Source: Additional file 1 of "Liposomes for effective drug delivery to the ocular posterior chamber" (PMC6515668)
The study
The authors prepare liposomes carrying two plant-derived drugs, berberine hydrochloride and chrysophanol, with or without a coating of the dendrimer PAMAM G3.0, and compare them with a plain drug suspension (CBs) in cultured cells, rabbit eyes and rat eyes.

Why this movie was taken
It is the plain suspension (CBs) condition of a cellular uptake test; separate movies show uncoated and coated liposomes. The cells are cultured human corneal epithelial cells (HCECs). The two drugs are not fluorescent, so formulations containing the fluorescent dye coumarin were used; green is presumably coumarin, overlaid on a grey transmitted-light image. Single panel from a live cell imaging analyzer. The paper says images were taken within 1 h, but also mentions a 24 h incubation, and its order is unclear; the frame interval is not given and no clock is printed. Scale bar 300 µm; field 1.70 × 1.27 mm.

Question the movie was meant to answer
Is coumarin given as a plain suspension taken up by the cells, and how does the signal behave over the recording?

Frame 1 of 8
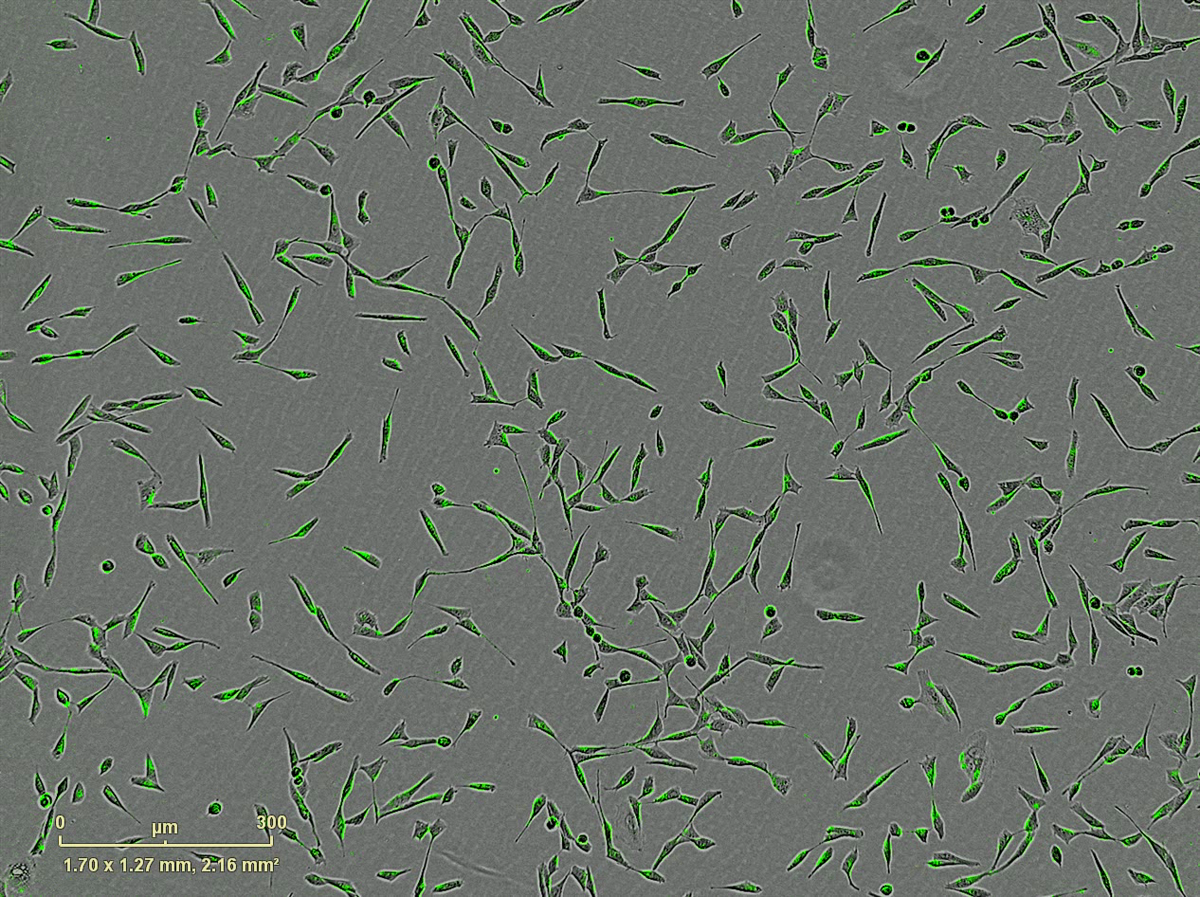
These human corneal epithelial cells come from the layer that forms the eye's outer barrier, where tight junctions between cells and lipid-rich membranes limit drug entry. Here they are sparse and well short of a sealed sheet: most are spindle-shaped or stellate, joined by thin processes into loose chains, so nearly every cell exposes its membrane directly to the medium. A few are round, some in pairs, and could be dividing or weakly attached.

The experiment asks whether coumarin, standing in for the non-fluorescent drugs, enters without a liposome carrier. Coumarin dyes used this way are typically small and lipophilic, so dissolved dye can diffuse across the plasma membrane and partition into internal membranes, while undissolved particles would have to dissolve, stick to the surface or be endocytosed. Dye can also leak back out or be pumped out.

Cells already carry coumarin in this first frame. Signal lies over most cell bodies and along some processes, uneven between cells, with little between them beyond scattered specks, possibly dye particles or debris. Loading therefore probably began before recording, although cell autofluorescence cannot be excluded without an undyed control. At this resolution, internal dye cannot be firmly separated from surface-bound dye; what follows will show whether cells gain, hold or lose it.

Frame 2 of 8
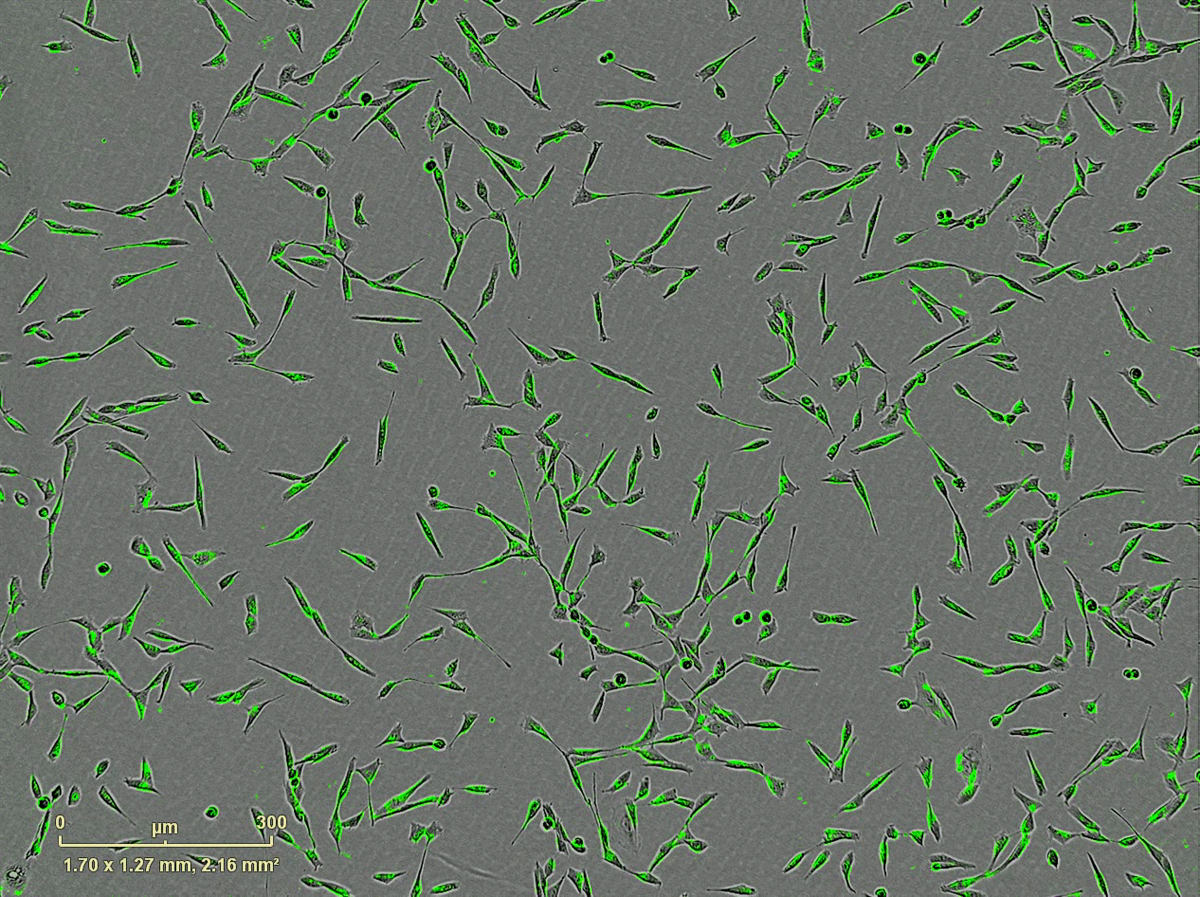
The cells are gaining coumarin fast: signal rises in almost every cell, typically by about half, and fills more of each body, while spindle shapes and chain contacts barely change. Entry therefore appears to outpace loss without a liposome carrier, probably because lipophilic dye crosses the exposed membranes and partitions into internal ones. The gain is shared by isolated and chained cells but remains uneven, perhaps reflecting differences in thickness, membrane content or efflux. Specks between cells also brighten, which could be settling dye particles. Because they rise together with the cells, a change in exposure or display scaling could contribute, and dye sticking to surfaces remains possible.

The small shape change over most of the field suggests a short interval, but some rounded cells are less stable. Two round pairs now lie on previously empty substrate, one of them beside another round cell. They probably settled from the medium or drifted in rather than divided there, since no parent cell stood in either place. Elsewhere, a compact cell at a chain's end has become knobbly without losing its signal, as in surface blebbing; its fate is unclear.

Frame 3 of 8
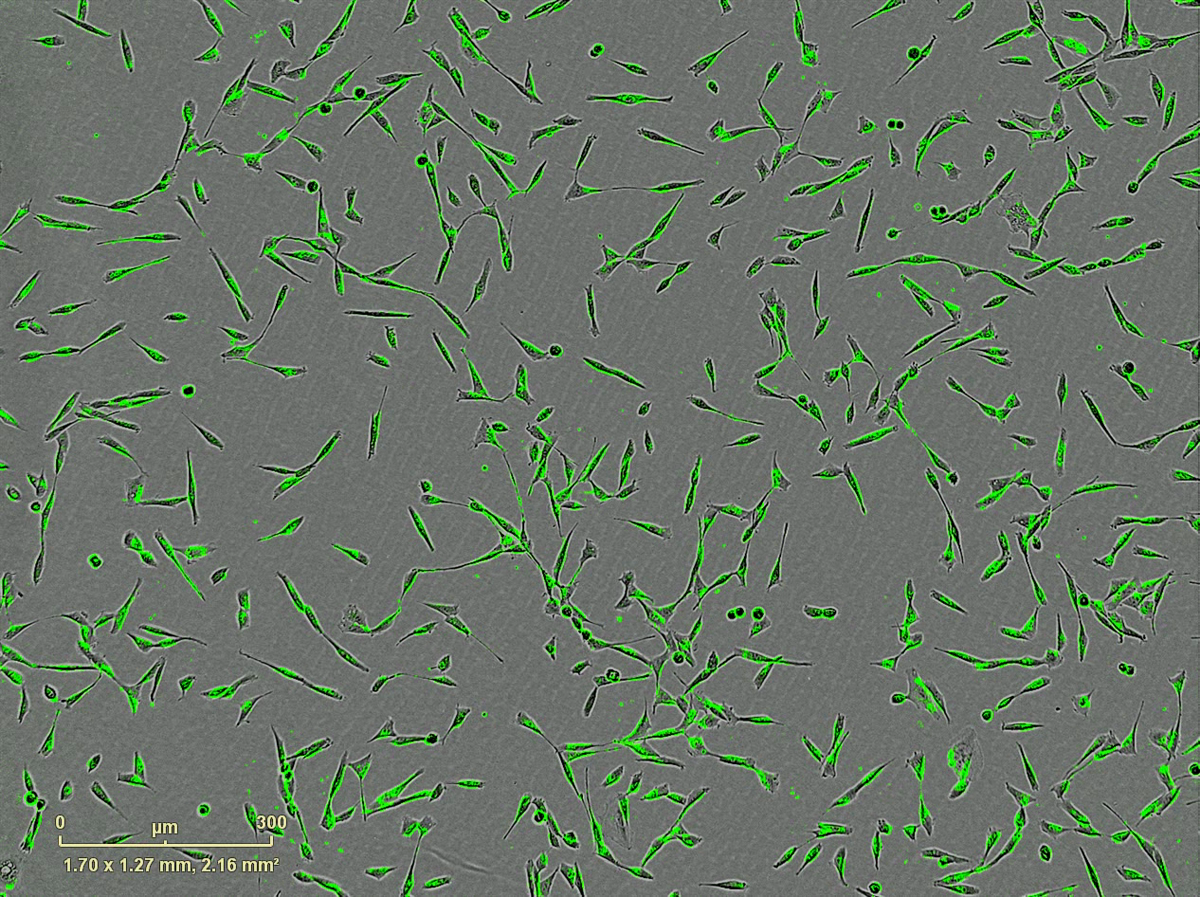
The cells keep gaining coumarin, but more slowly: most brighten again, typically by about a fifth, against about half in the previous interval. Spindle cells are filled more completely, yet bright and dim neighbours keep their ranking. Entry may be approaching balance with back-diffusion or efflux, or the suspension may be limited by how fast particles dissolve. In broad, flattened cells, signal stays in patches over the thicker body while the thin margins remain mostly dark. That fits dye in internal membranes near the nucleus, though thickness alone could produce it.

The culture stays attached and keeps its chains, with no sign of general toxicity. A small oval cell beside a spindle cluster has rounded up, which could precede division or reflect weakened adhesion. A cell touching the end of a spindle has also become a sphere. The knobbly cell at a chain's end is still irregular and still carries its signal, so its surface activity continues without visible loss of dye.

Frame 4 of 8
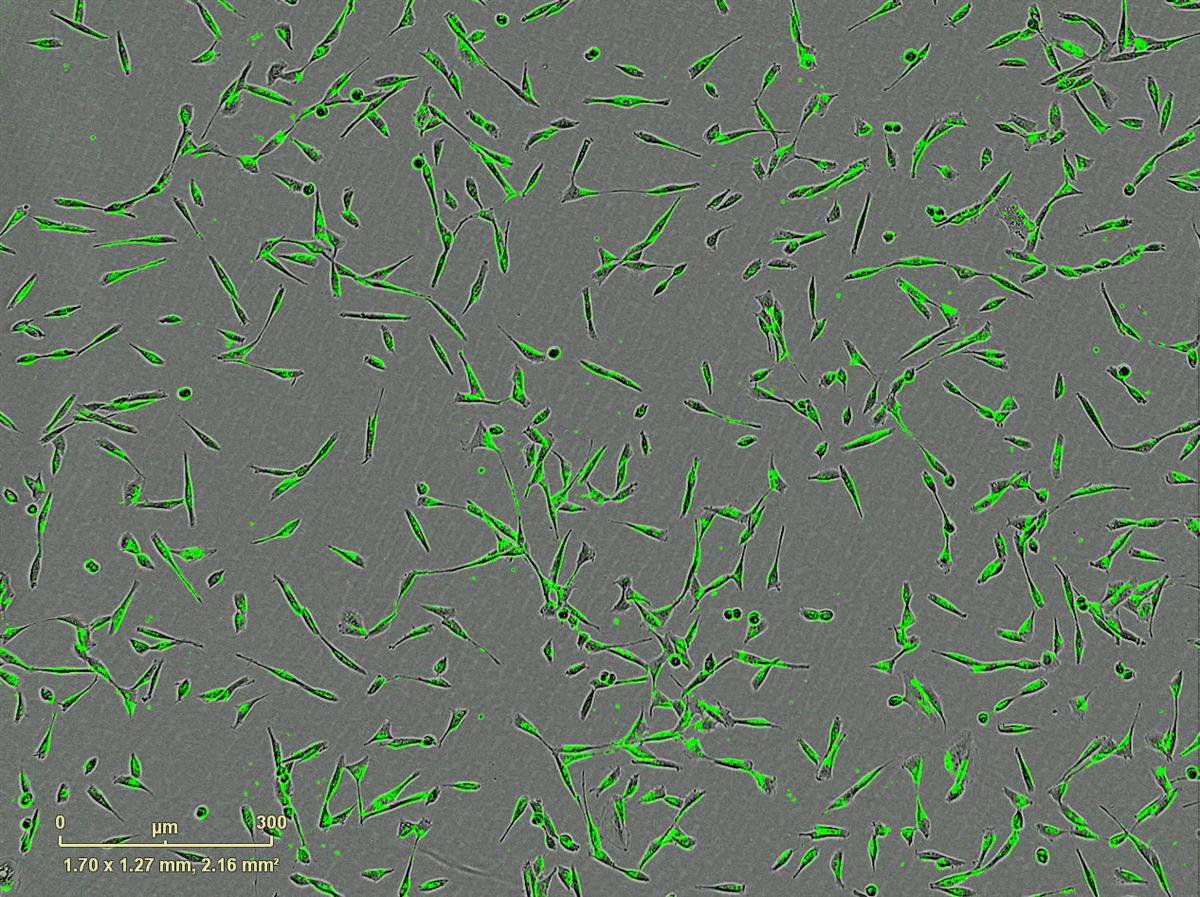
Coumarin loading is still rising but is close to levelling off: the typical cell gains less than a tenth, with its patchy distribution unchanged. The successively smaller gains strengthen the view that entry and loss are approaching balance, or that little dissolved dye remains available, though a few bright areas have reached the display limit and could hide further gain. Cells are not visibly losing dye, and the persistent bright and dim neighbours suggest stable differences in cell thickness, membrane content or efflux.

Loaded cells remain active. On a spindle cell in the lower central cluster, a single round cell has become two smaller, touching round cells, most likely by dividing. Toward the lower right, another round cell wedged beside a spindle has also become two, and an isolated round cell on the left has a waist like a cleavage furrow. If so, coumarin is not blocking cytokinesis in these cells, and each daughter would inherit part of the dye, diluting the load per cell without any export. In a nearby chain, cells that abutted have pulled apart and are now joined only by a thin bridge, consistent with adhesion and contractile tension being remodelled.

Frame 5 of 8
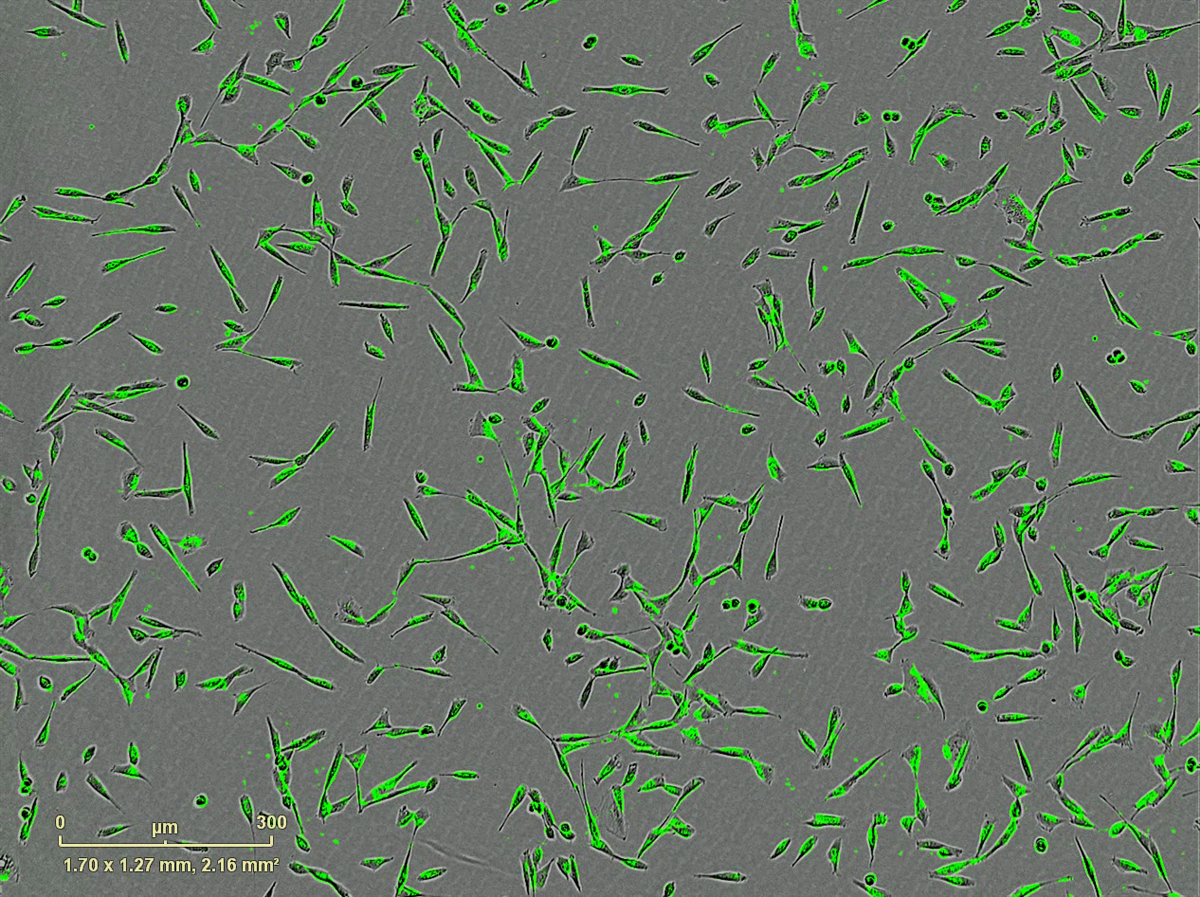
Net coumarin uptake has almost stopped: signal is only 2 to 3% higher in the typical cell, with about as many cells flat or slightly down as up. No overall loss is seen. Entry and loss are probably near balance, or the dissolved dye is nearly used up.

Division continues in loaded cells. In the lower central cluster, a dark round cell has become two smaller touching cells, and a round cell lying on a spindle near the top has done the same, as expected after cytokinesis. The pair that formed nearby in the previous interval is becoming irregular, which fits daughters rebuilding adhesions to spread again. On the right, a round cell resting on a spindle has been replaced by a tight trio of similar small bodies, and the spindle beside it has shortened away. That could be a three-way mitosis, or a normal division beside another cell that rounded up.

At the edge of the central cluster, the thin bridge has broken, and the cell left at a spindle's end has rounded up, perhaps entering mitosis or loosening its grip. Above it, a cell has withdrawn its process from the chain and stands alone, so contacts remain changeable, as in a migrating, unsealed epithelium.

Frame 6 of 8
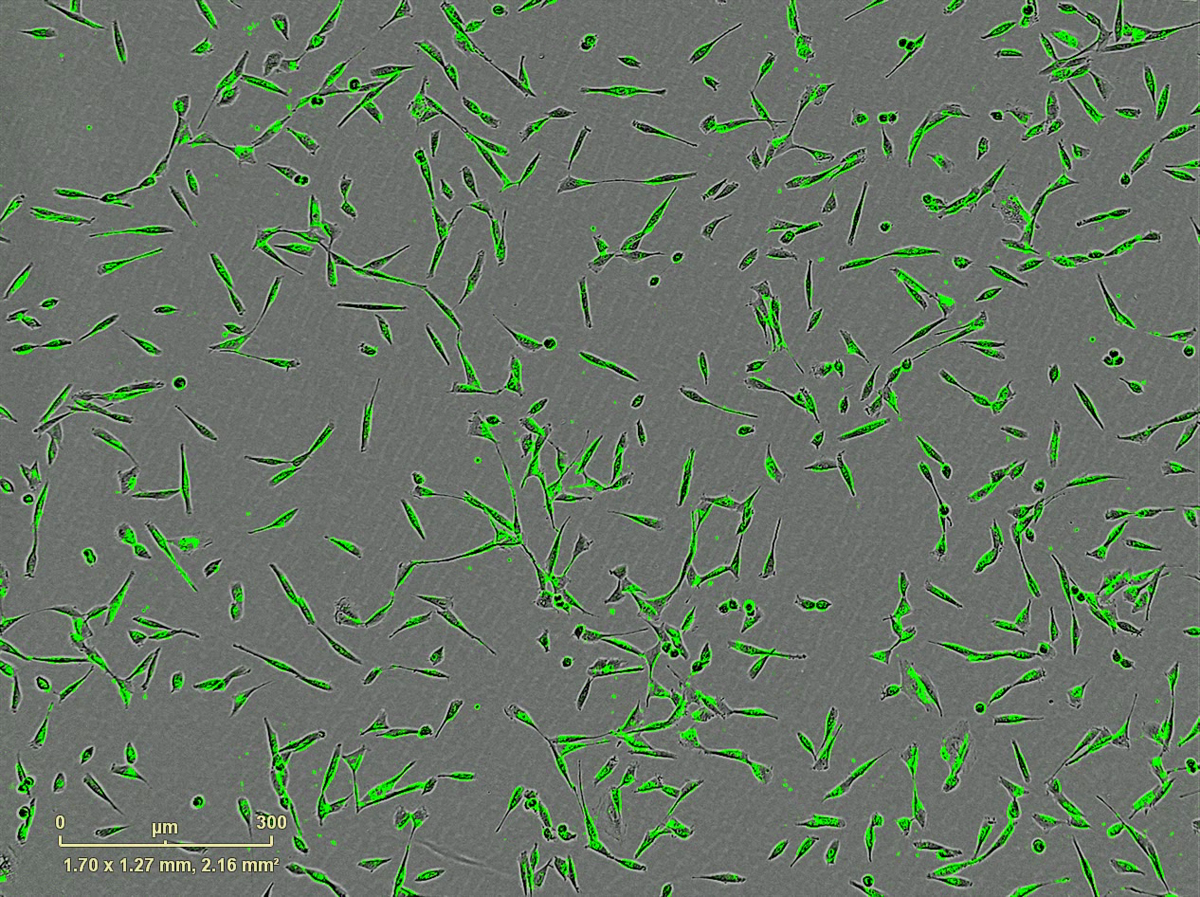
The cells hold a plateau of coumarin: the typical cell reads about 2% lower than before, too small to call a loss, and nearly all stay clearly loaded with the same patchy pattern. A slight focus change comes with the dip and could explain it, as could bleaching or a little back-diffusion or efflux.

Cells continue to cycle. Where several processes meet in the central chain, a round cell now appears as two small touching bodies, most likely daughters just after cytokinesis. A round cell at the end of a spindle in the upper part of the field has also split in two, and another nearby has drawn in a waist. In the lower central cluster, the earlier daughter pair has flattened into a broad, ruffled patch, showing that loaded daughters can re-adhere. Near it, a small oval cell has drawn in its ends and become round, as cells do when they loosen adhesions for mitosis, although detachment is also possible. The trio on the right persists.

Toward the right side, a cell has lost the long process that tied it to its neighbour and now lies alone as a short spindle. Contractile tension probably broke that weak contact; the rest of the culture stays attached.

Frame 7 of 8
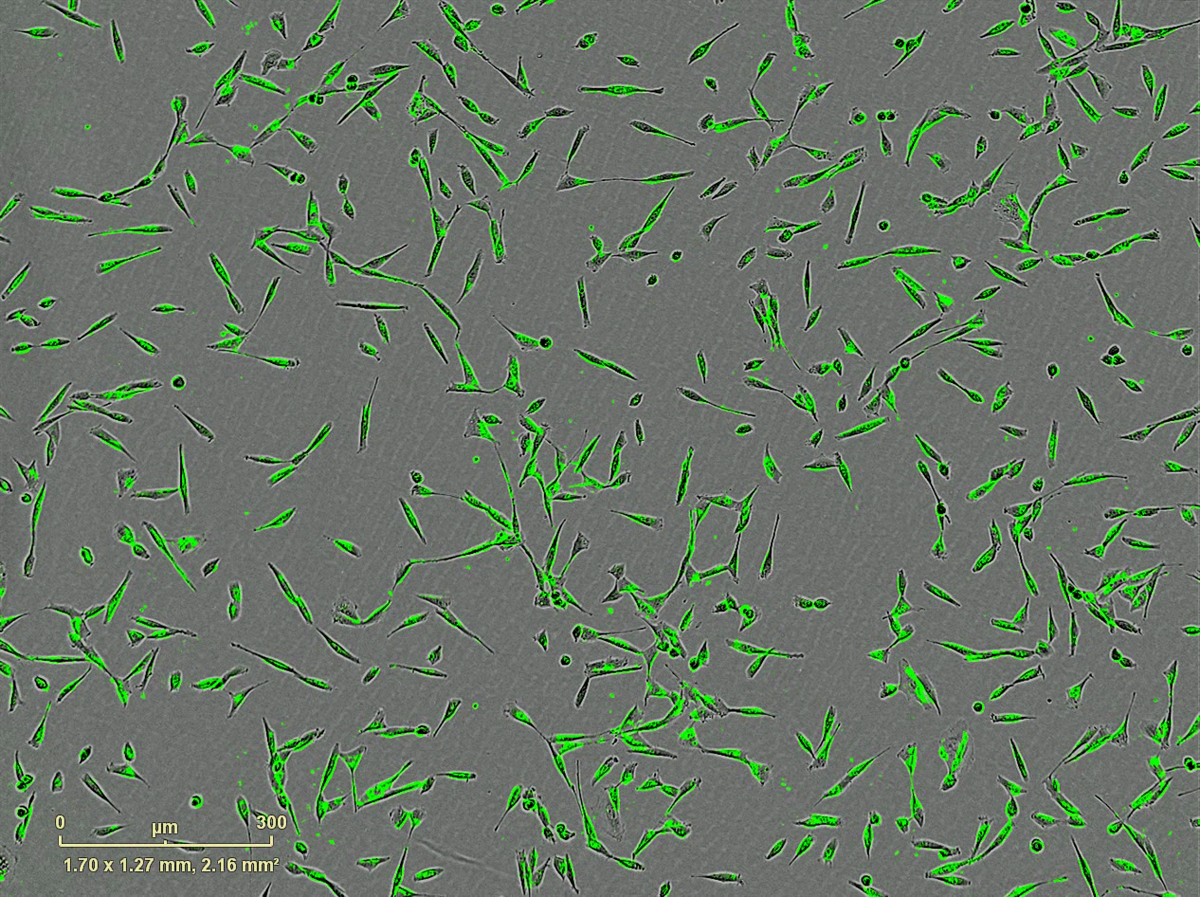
The cells hold their coumarin: load is essentially unchanged, if anything back up by a fraction of a percent, so the slight dip in the previous interval does not continue. Entry and loss therefore stay near balance, or little moves in either direction because the dye is held in internal membranes; the frames cannot tell these apart. Nothing here shows net export.

Division is still going on in loaded cells. In the cluster at the upper left, two round cells attached to spindle processes each now appear as two touching bodies. In the lower central area, the round cell beside the pair that arrived at the start of the recording also shows two bodies. That pair has itself lost its round outline, put out short processes and reached toward this neighbour, so cells that arrived rounded are viable enough to attach and spread.

The rest of the culture is mostly stationary but still adjusts its contacts. On the right, two chained cells have separated and each has drawn in its end, while at the lower left a spindle has pulled its tip back from a small oval neighbour. Contractility and adhesion turnover therefore persist. An isolated round cell remains round, so its rounding gives no evidence yet of division.

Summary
Sparse corneal epithelial cells, with no sealed barrier, expose their membranes directly to the suspension. Coumarin 6, the usual dye of this kind, is lipophilic and moves quickly into membranes (PMC8399891), so cell load probably reflects entry against back-diffusion and efflux. No clock is given, so times are frame numbers. Cells already carry about half of their final signal in frame 1. The typical cell gains about 55% by frame 2, 20% more by frame 3, 8% by frame 4 and 2 to 3% by frame 5, then stays flat within about 2% through frame 7: a smooth approach to a plateau, with no established decline. Bright and dim neighbours keep their ranking. Specks between cells brighten over the same frames, so settling dye or a display change may add to the rise. The cells keep working: round cells appear to divide in frames 4–7, daughters re-spread in frames 5–6, two round pairs arrive in frame 2, of which one clearly spreads by frame 7, and chain contacts thin or break in frames 4–7. Most cells stay attached, without obvious widespread toxicity.

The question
Mostly answered for the signal, partly for uptake. Coumarin given as a plain suspension becomes associated with nearly all cells, rises with shrinking steps, plateaus near frame 5 and is retained through frame 7. True internalisation is likely, since patches stay over cell bodies and move with them, but surface-bound dye cannot be excluded at this resolution, and a few bright areas reach the display limit. In the two liposome movies the same measure also rises and plateaus, but starts at roughly 60% of its plateau against under 40% here, and ends somewhat higher. That fits faster loading with a carrier, if dye dose, start time and display scaling match, which is not stated. Rapid transfer of coumarin 6 from liposomes to cell membranes is also known (PMC8399891), so it may not track the carrier, or berberine and chrysophanol. Without an undyed control or a clock, neither autofluorescence nor an uptake rate can be settled. Berberine has itself been imaged in cells by green emission under 488 nm excitation (PMC6487271), so a drug-only control is needed too.

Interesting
First, the cells are mostly spindle-shaped rather than cobblestone. Low density or a partial epithelial-to-mesenchymal shift could explain this, and would make uptake here a poor guide to an intact cornea. The shape is certain, its cause is not. Stain E-cadherin, ZO-1 and vimentin, and repeat uptake in confluent, stratified cultures.

Second, a round cell resting on a spindle on the right (frames 1–4) is replaced by a tight trio of similar bodies from frame 5 to frame 7, with the shortened spindle still nearby. This could be a three-way mitosis, or a normal division beside another rounded cell. Confidence is low. Image labelled histones and tubulin at short intervals, with and without the suspension.

Third, cells already round in frame 1 divide only in frames 4–7, and a daughter pair spreads within two frames. As mitotic rounding usually lasts about an hour in cultured human cells, the recording probably spans an hour or a few hours rather than 24 h. This is a guess unless rounding is prolonged; a recorded clock would settle it and turn the plateau into a rate.

